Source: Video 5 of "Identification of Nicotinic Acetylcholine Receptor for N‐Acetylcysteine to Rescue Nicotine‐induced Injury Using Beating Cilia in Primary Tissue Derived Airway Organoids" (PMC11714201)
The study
The authors grow airway organoids from human bronchial tissue removed at surgery. The organoids have motile cilia on their outer surface. The authors expose them to cigarette smoke, tobacco extract or nicotine, with or without the drug N-acetylcysteine, and record ciliary beating.

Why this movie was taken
To follow ciliary beating and cell viability in a smoke-exposed organoid. Top row: bright-field panels labelled 0h, 1h and 5h of smoking challenge (gaseous phase of cigarette smoke). Bottom row: confocal panels labelled +1h, +3h and +5h, apparently counted from the 5h point, stained with Calcein-AM (green, live cells) and PI (red, dead cells); these may be still images. Right: a drawing of the procedure, not data. The panels appear to show one organoid, but this is not stated. The hour labels belong to the panels and are not a running clock; the frame interval of this movie is not given. Scale bars 50 µm.

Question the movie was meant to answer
How do ciliary beating and cell viability compare over time in an organoid exposed to smoke?

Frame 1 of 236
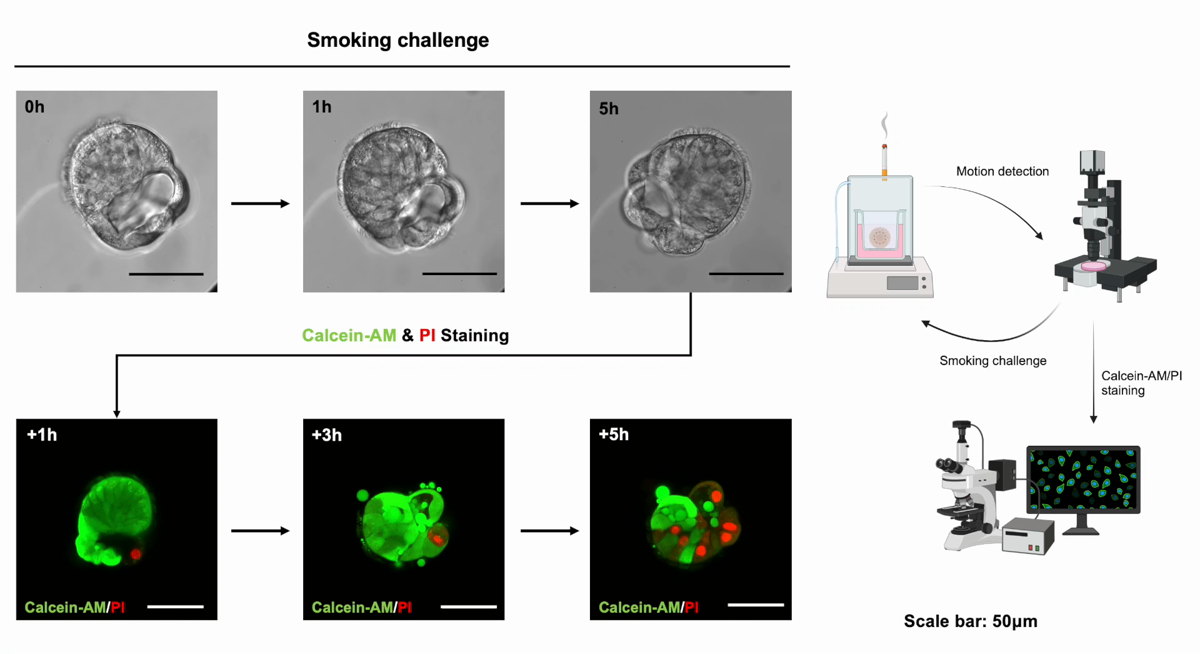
This organoid is a ball of human bronchial epithelium, roughly 80 to 90 µm across, turned with its apical surface outward, so multiciliated cells carry their motile cilia into the medium. In the airway, such cilia bend by ATP-driven dynein sliding of their microtubule doublets, and their coordinated strokes move mucus. The experiment asks whether gaseous smoke slows or stops this motor before, or only alongside, cell death.

At 0h the epithelium is compact and bears a fringe of cilia along the margin opposite a large clear cavity, which is probably fluid-filled. The fringe is still present at 1h, and at 5h it is the sharpest of the three, with individual tufts resolved, although the organoid lies in a different orientation, probably because it turned or was repositioned. One frame cannot show whether any of these cilia beat.

The later viability panels already suggest delayed death. At +1h most cells retain calcein, meaning working esterases and intact membranes, and one PI-positive nucleus in the dim wall of the cavity marks a ruptured cell. By +3h calcein-filled round bodies sit on and beside the surface and inside the cavity, probably blebs or extruding cells, yet still only one cell in this plane is clearly PI-positive. By +5h about six nuclei take up PI and calcein survives in patches. Without an unexposed control here, smoke cannot be separated from handling or staining stress.

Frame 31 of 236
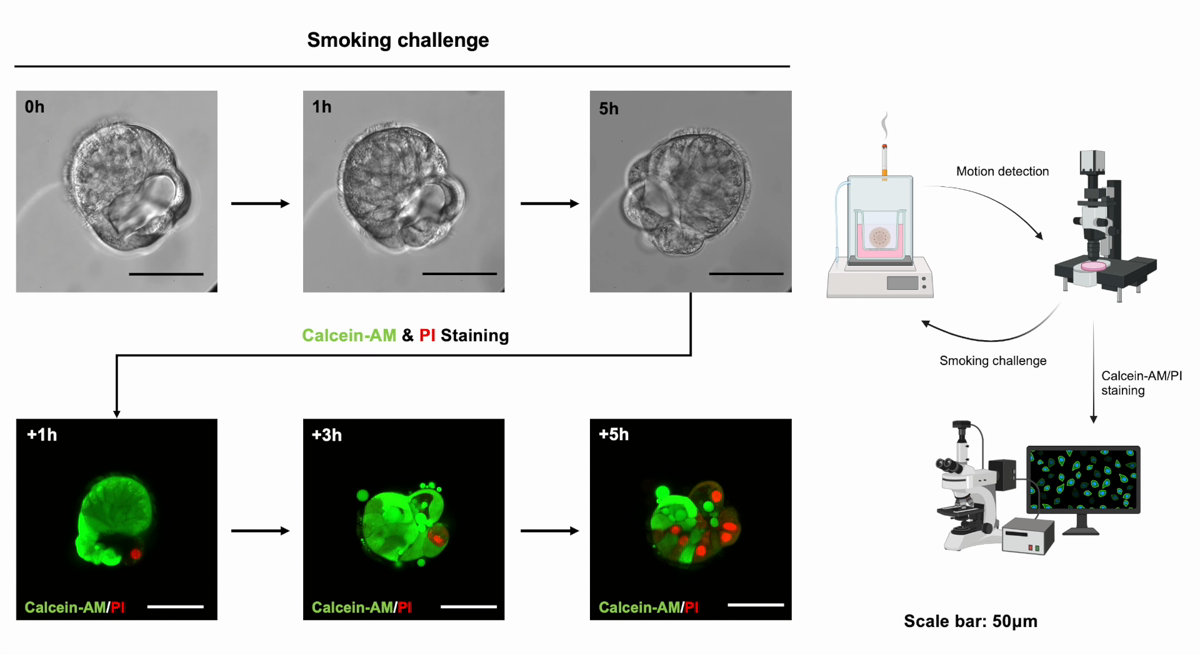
At 0h, before the smoke could act, the cilia are beating and probably pushing the whole organoid round. The ciliary fringe opposite the cavity changes from image to image far more than the cells beneath it, and the body turns by about 2° in one direction. The ciliated lobe swings by about 2 µm and the cavity's upper end by about 1.5 µm, while the cavity's lower corner moves by only about 0.5 µm. The cavity keeps its shape, so an intact epithelium is pivoting rather than swelling or contracting. A loosely held body would turn this way if strokes on its outward-facing cells did not cancel out, although medium flow could also contribute.

At 1h the body holds its position, but its cilia are also beating: the tufts along the same margin bend and straighten in successive images over cells that stay put. One hour of smoke has therefore not stopped the motor, and the lack of turning must mean weaker thrust, balanced strokes or attachment.

At 5h the fringe is sharply resolved and its tufts do not change, so these cilia appear to have stopped. The calcein and PI patterns do not change, as expected if those panels are stills.

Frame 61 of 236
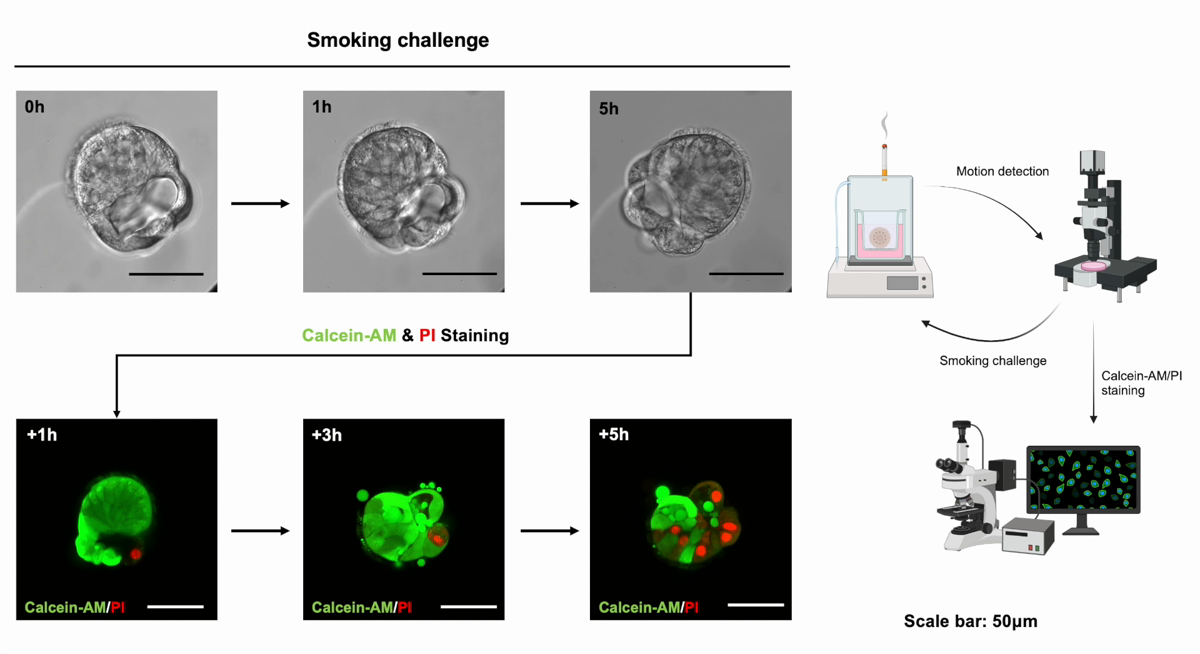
At 0h the epithelium keeps turning the same way, by a further 2.4° or so, which points to a steady net push rather than rocking. The ciliated lobe swings by about 2.5 to 3 µm away from the ciliated side and the cavity's upper end by nearly 2 µm, while the lower edge and the cavity's lower corner move by about 0.5 µm. The pace is even through the interval. The cavity keeps its outline, so cell volume and the epithelial barrier appear unchanged. Uneven thrust from the ciliated side, pivoting a loosely held body, would produce this; stage drift alone should move every part equally, though passive flow could also turn it.

The 0h fringe keeps changing once the turning is allowed for, as beating cilia should. The 1h fringe keeps beating too, with its tufts alternately leaning and upright while the cells below stay still. Cilia can thus remain active after smoke without moving the body.

At 5h the cilia are still present and keep exactly the same tuft pattern, so they have been neither shed nor seen to move. Calcein and PI are unchanged, adding no new information on death.

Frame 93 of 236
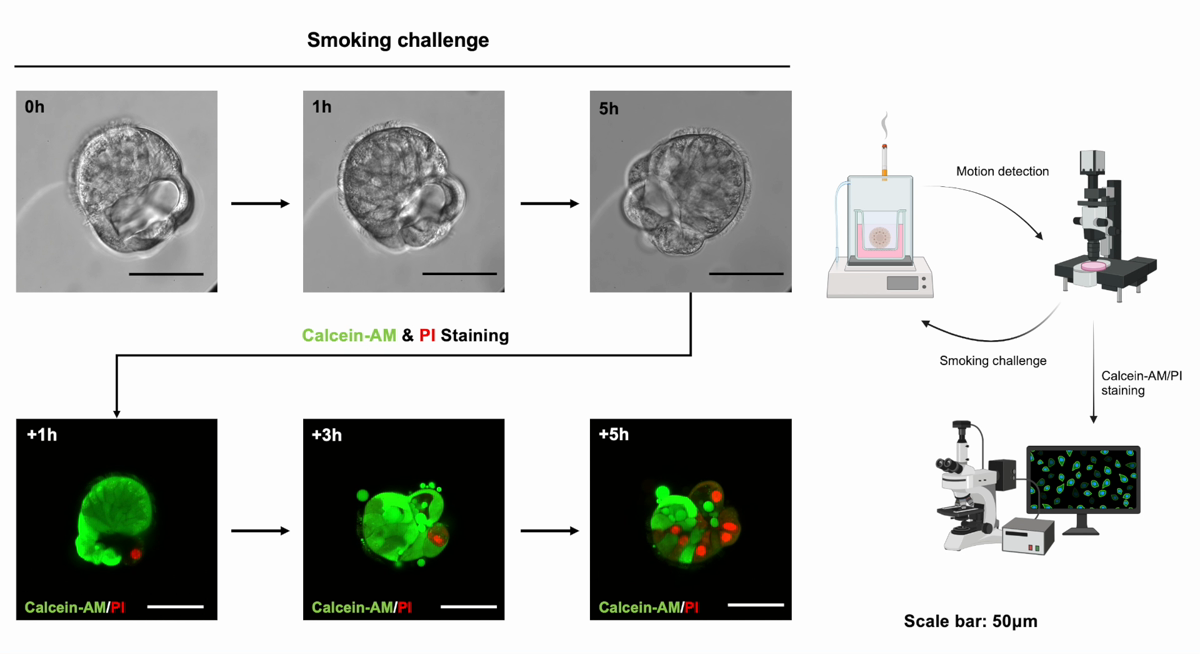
At 0h the organoid keeps turning the same way at much the same pace, as if the cilia apply a constant net torque to a loosely held body. The cavity's upper end swings by roughly 2 µm and the ciliated lobe by about 2.5 to 3 µm, a rotation of about 2.3°, while the cavity's lower corner moves by only about 0.6 µm. The pivot strengthens the turning reading over uniform stage drift, though medium flow could still contribute. The cavity keeps its shape, so the epithelium moves as an intact unit. The fringe still varies from image to image with no repeating pattern, which fits beating faster than the images sample, or beating that is not synchronous.

At 1h the cilia beat with a visible rhythm: tufts along the margin return to much the same posture about every four images. This regularity could mean a slower, more orderly beat than at 0h, but sparse sampling can make a fast beat look slow, so slowing is only a suggestion.

At 5h the tufts remain motionless on a still body. Attachment could hold the body but would not freeze each cilium, so the ciliary motor has probably stopped there. Calcein and PI do not change.

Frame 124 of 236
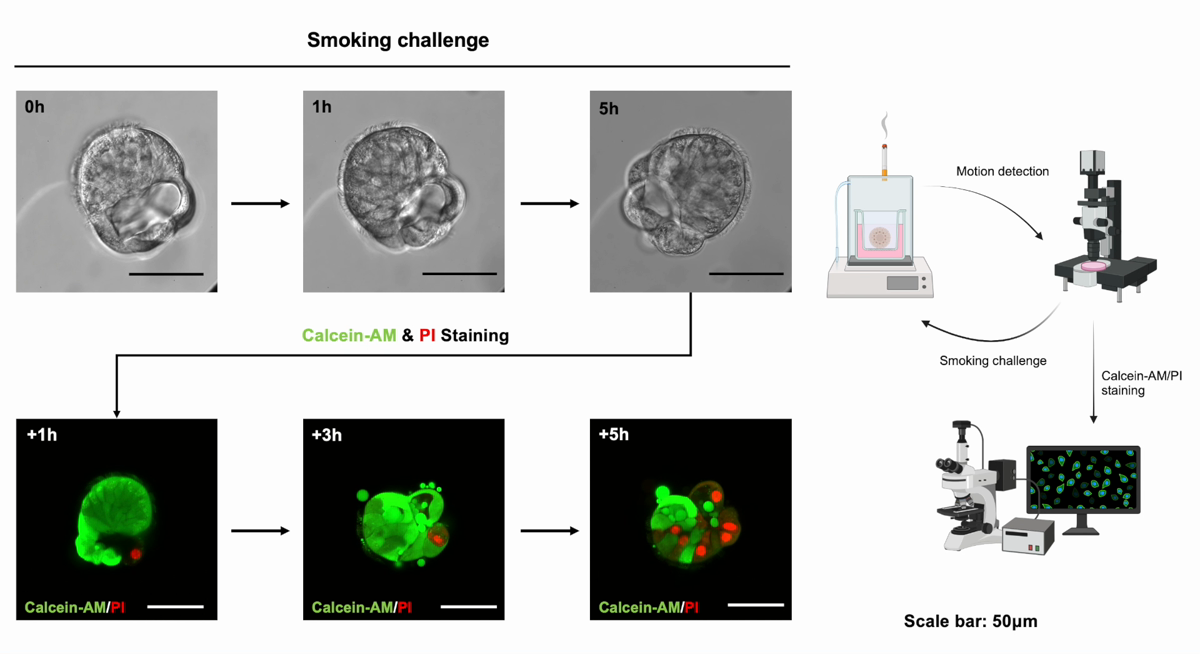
At 0h the organoid turns a further 2° or so in the same direction, so this is slow, one-way rotation. The ciliated lobe swings by about 2.5 µm and the cavity's upper end by nearly 2 µm, while the cavity's lower corner again stays nearly fixed, and the movement is spread evenly through the interval. Uncancelled ciliary thrust on a body held near that corner would probably produce this. A steady flow in the medium could do the same, so rotation alone is not proof of beating; the fringe, which keeps changing relative to the cells that bear it, is the better evidence.

At 1h the cilia continue their rhythmic bending along most of the ciliated margin, with no sign of weakening during the recording. The body still does not turn. In another recording from this study an organoid labelled stationary also has an active fringe, so a still body does not mean still cilia.

At 5h the same tufts stand in the same positions, with no beat that these images can resolve. Calcein and PI are unchanged.

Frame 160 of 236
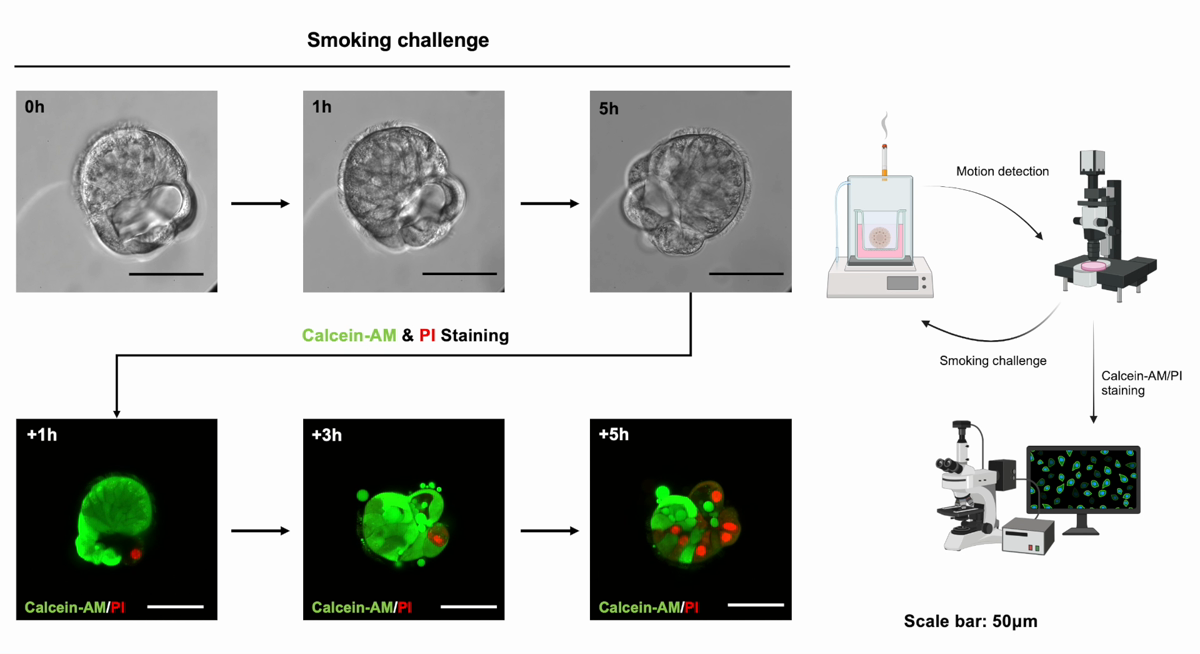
At 0h the organoid turns about 2.2° further the same way, and it now probably also rolls out of the imaging plane. The ciliated lobe moves by about 2.5 µm and the cavity's upper end by about 2 µm, somewhat less than a flat turn would carry it, while the lower corner again stays nearly fixed. The cavity's upper end looks slightly flatter, and the mottling of cells in the ciliated lobe has changed, so different cells seem to be coming into focus. A roll explains these better than fluid loss or cell shape change, since the overall size is steady, although a small focus shift could add to it.

Beating on one side of a body held near that corner could drive such turning, but flow remains an alternative. The lobe's fringe changes too quickly from image to image for the slow roll to account for it.

The 1h cilia keep beating on a body that does not turn, so smoke has not arrested them by then. The 5h cilia remain in place and motionless, which is loss of movement without loss of cilia. Calcein and PI are unchanged.

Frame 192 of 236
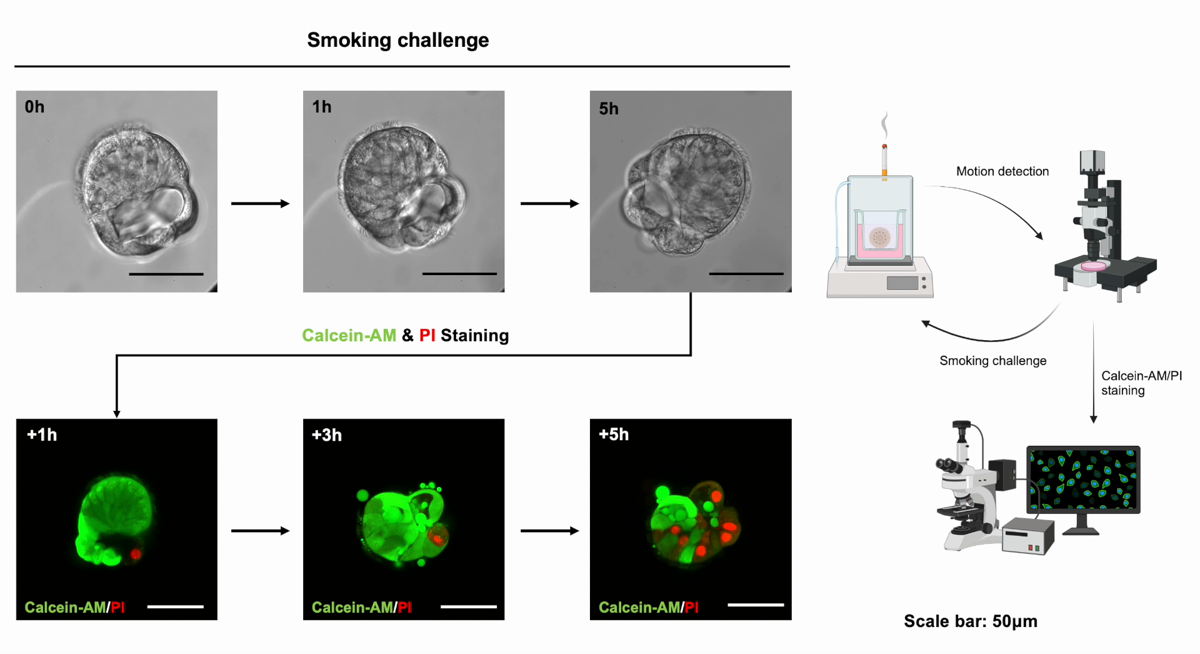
At 0h the organoid keeps turning in the same direction by another 2.2° or so, at an unchanged pace. The ciliated lobe swings by about 2.5 to 3 µm and the cavity's upper end by about 2 µm, and the lower margin shifts by about 0.7 µm with the cavity's lower corner. The pivot region therefore slides slowly as the body turns, so the organoid is probably held loosely there rather than by a firm anchor, and uneven ciliary thrust or medium flow could both turn and slide it. The steady cavity outline argues against swelling or fluid loss.

The fringe on the lobe shows separate strands along the upper shoulder, and the mottling beneath it changes again. The continuing roll can explain the mottling, but the fringe varies faster than the body moves, as beating cilia would.

At 1h the cilia are still beating on a body that drifts by well under 1 µm. At 5h neither cilia nor body moves. Propulsion therefore already looks lost while beating persists, although attachment or balanced strokes at 1h could also keep the body still. Calcein and PI are unchanged.

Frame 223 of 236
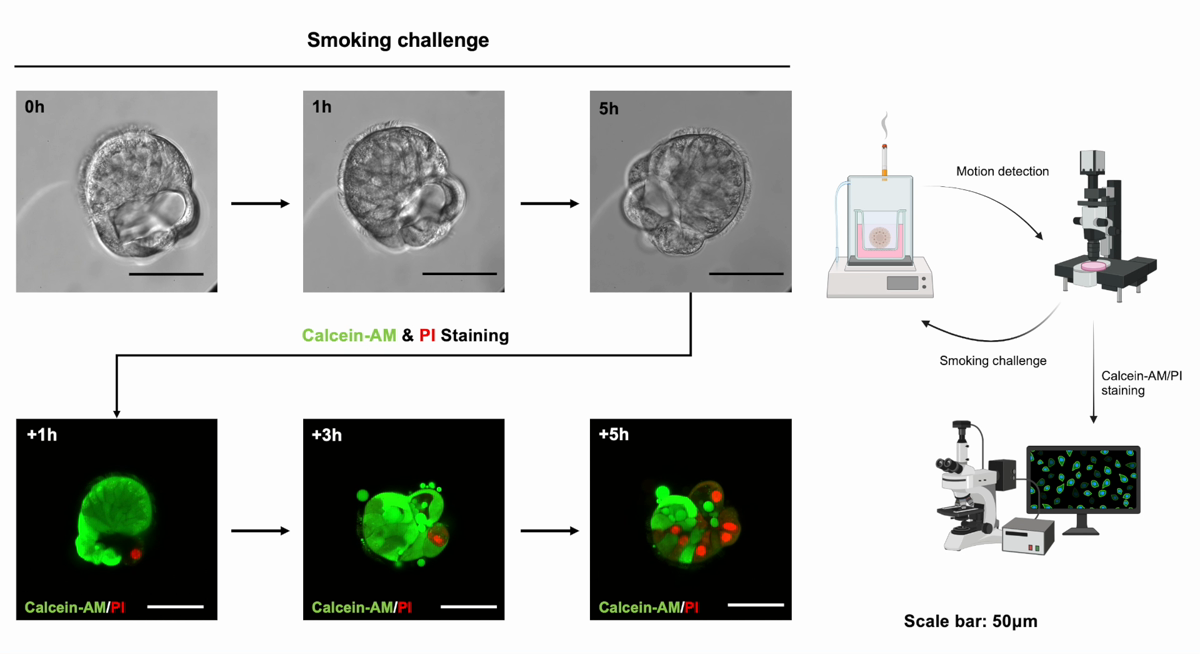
At 0h the organoid keeps turning the same way, slightly faster, so it still looks like a loosely held body under a persistent net push. It rotates by about 2.7°: the lobe swings by about 3 µm and the cavity's upper end by roughly 2.4 µm, while the lower margin and the cavity's lower corner shift by only about 0.6 to 0.7 µm. The cavity remains intact, so the epithelium is being carried as one unit. Other apical-out airway organoids are propelled by their beating cilia [PMC9089294], and healthy nasal spheroids either spin or beat without rotating [PMC5364668]. Uneven thrust is therefore plausible here, but steady medium flow is not excluded.

The second of those behaviours matches the 1h organoid, whose cilia beat without turning it. Its stillness could thus reflect attachment or balanced strokes as well as weaker beating.

The 5h organoid is different: its cilia are in place, clearly resolved and motionless, which neither attachment nor balance would produce. Calcein and PI are unchanged.

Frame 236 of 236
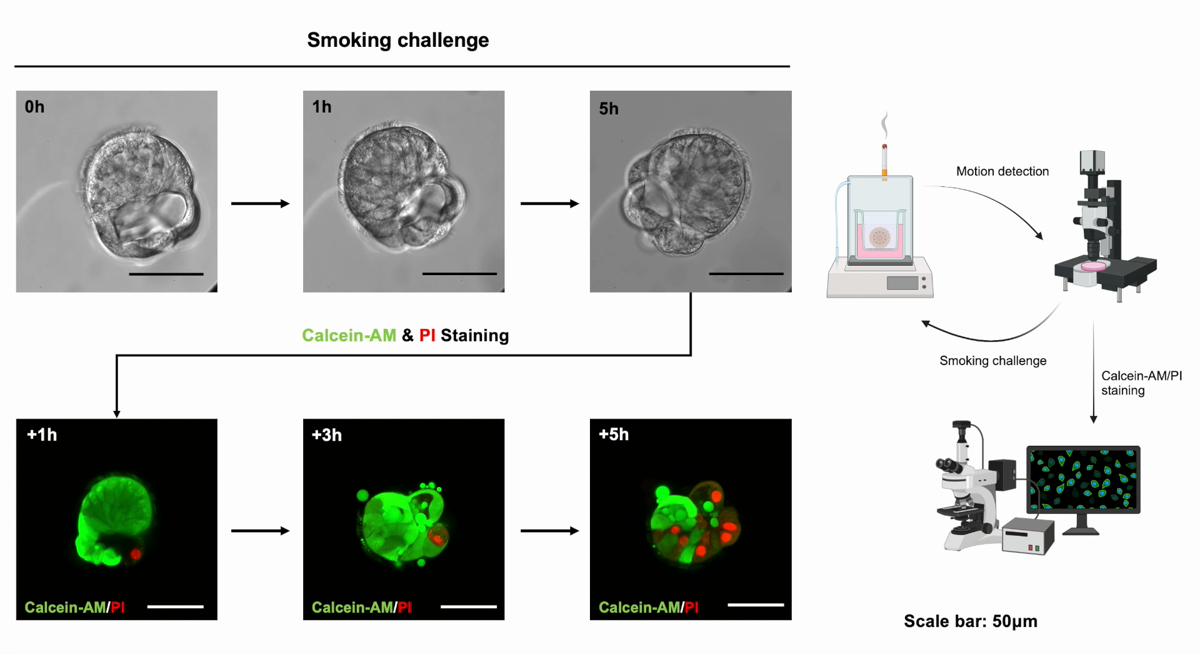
The cilia at 0h are still beating and the organoid is still turning at the end: it rotates by about 1.5° in this short interval, carrying the lobe by about 1.5 µm and the cavity's upper end by about 1 µm. The fringe changes again over the lobe, more than the turn alone would produce.

The 1h cilia are also still beating, rhythmically, on a body that barely moves. The 5h cilia show no movement at all: each tuft keeps the posture it had at the start, while the image grain over the organoid keeps varying, so this appears to be a live recording rather than a still. The same view at 1h shows beating clearly, so a comparable beat at 5h should have been seen. Ciliary arrest therefore probably falls between 1h and 5h.

Most cells still hold calcein at +1h after that point, and PI-positive nuclei become numerous only by +5h. This fits ciliary failure preceding widespread death, perhaps through energy loss or oxidative damage, but without an unexposed control smoke is not proven to be the cause.

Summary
Multiciliated cells line the outside of this organoid, where dynein-driven cilia push directly on the medium. In the airway, the same strokes move mucus. The hour labels mark separate recordings, so changes within the movie belong to each panel.

At 0h, the cilia beat and the intact epithelium turned steadily by about 17° in one direction between frames 1 and 236. The ciliated lobe moved roughly 20 µm and the upper end of its cavity about 14 µm, while the cavity's lower corner moved about 4 µm. Uneven ciliary thrust on a loosely held body probably caused this, although medium flow could contribute.

At 1h of smoke exposure, the body barely moved but the cilia still beat, in a rhythm that returned about every four images. At 5h, the cilia were present, sharply resolved and motionless. At +1h after the 5h point, most cells held calcein and one nucleus was clearly PI-positive. By +3h, calcein-filled round bodies lay around the organoid and inside its cavity, and still only one cell was clearly PI-positive. By +5h, about six nuclei in the plane were PI-positive and calcein was patchy. Loss of ciliary movement therefore probably preceded widespread membrane failure.

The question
The movie largely answers it for one organoid. Beating is present at 0h, persists at 1h without turning the body, and is not detectable at 5h. Frames 1, 61, 124, 192 and 236 show the 0h organoid turning; frames 7, 11, 18, 23 and 27 show the 1h tufts changing posture over still cells, while the 5h tufts do not. Most cells still appear alive at +1h, and death becomes widespread by +5h, so motility seems to fail before viability.

The limits are real. Each recording supplies only about 50 distinct images with no stated interval, so there is no beat frequency, and a slower beat at 1h is only a suggestion. Viability was not stained at 0h or 1h, and this movie has no unexposed or staining-only control. In the study's companion recording of gaseous smoke (Supplemental Video 3), the unexposed organoid's fringe stays active through 3h while the exposed one falls still by 3h. That supports smoke as the cause of ciliary arrest, but not of the later death.

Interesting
1. Cilia remain in place after movement stops. Smoke may arrest the motor through ATP loss or dynein damage rather than by shedding cilia. I am confident that the fringe persists and is still at 5h, but the mechanism is a guess. High-speed video during washout, with ATP measurement and axonemal dynein staining, would test whether the arrest is reversible.

2. At 1h the organoid stops turning while its cilia still beat. Thrust may fall before beating ends, but attachment or balanced strokes would look the same: an organoid labelled stationary in Supplemental Video 1 also has an active fringe. Tracer beads around freely suspended organoids, with high-speed video every few minutes between 1h and 5h, would separate these.

3. Death is patchy and preceded by round bodies: calcein-filled spheres appear at +3h, the first PI-positive nucleus lies in the dim wall of the cavity, and at +5h PI-positive nuclei sit beside calcein-bright cells. The spheres could be blebs or extruded live cells, and cell types may differ in sensitivity, or dye and smoke may reach cells unevenly. I hold this tentatively, from one organoid and single planes. Continuous z-stacks with membrane, caspase-3/7 and cell-type markers, beside an unexposed stained organoid, would test it.

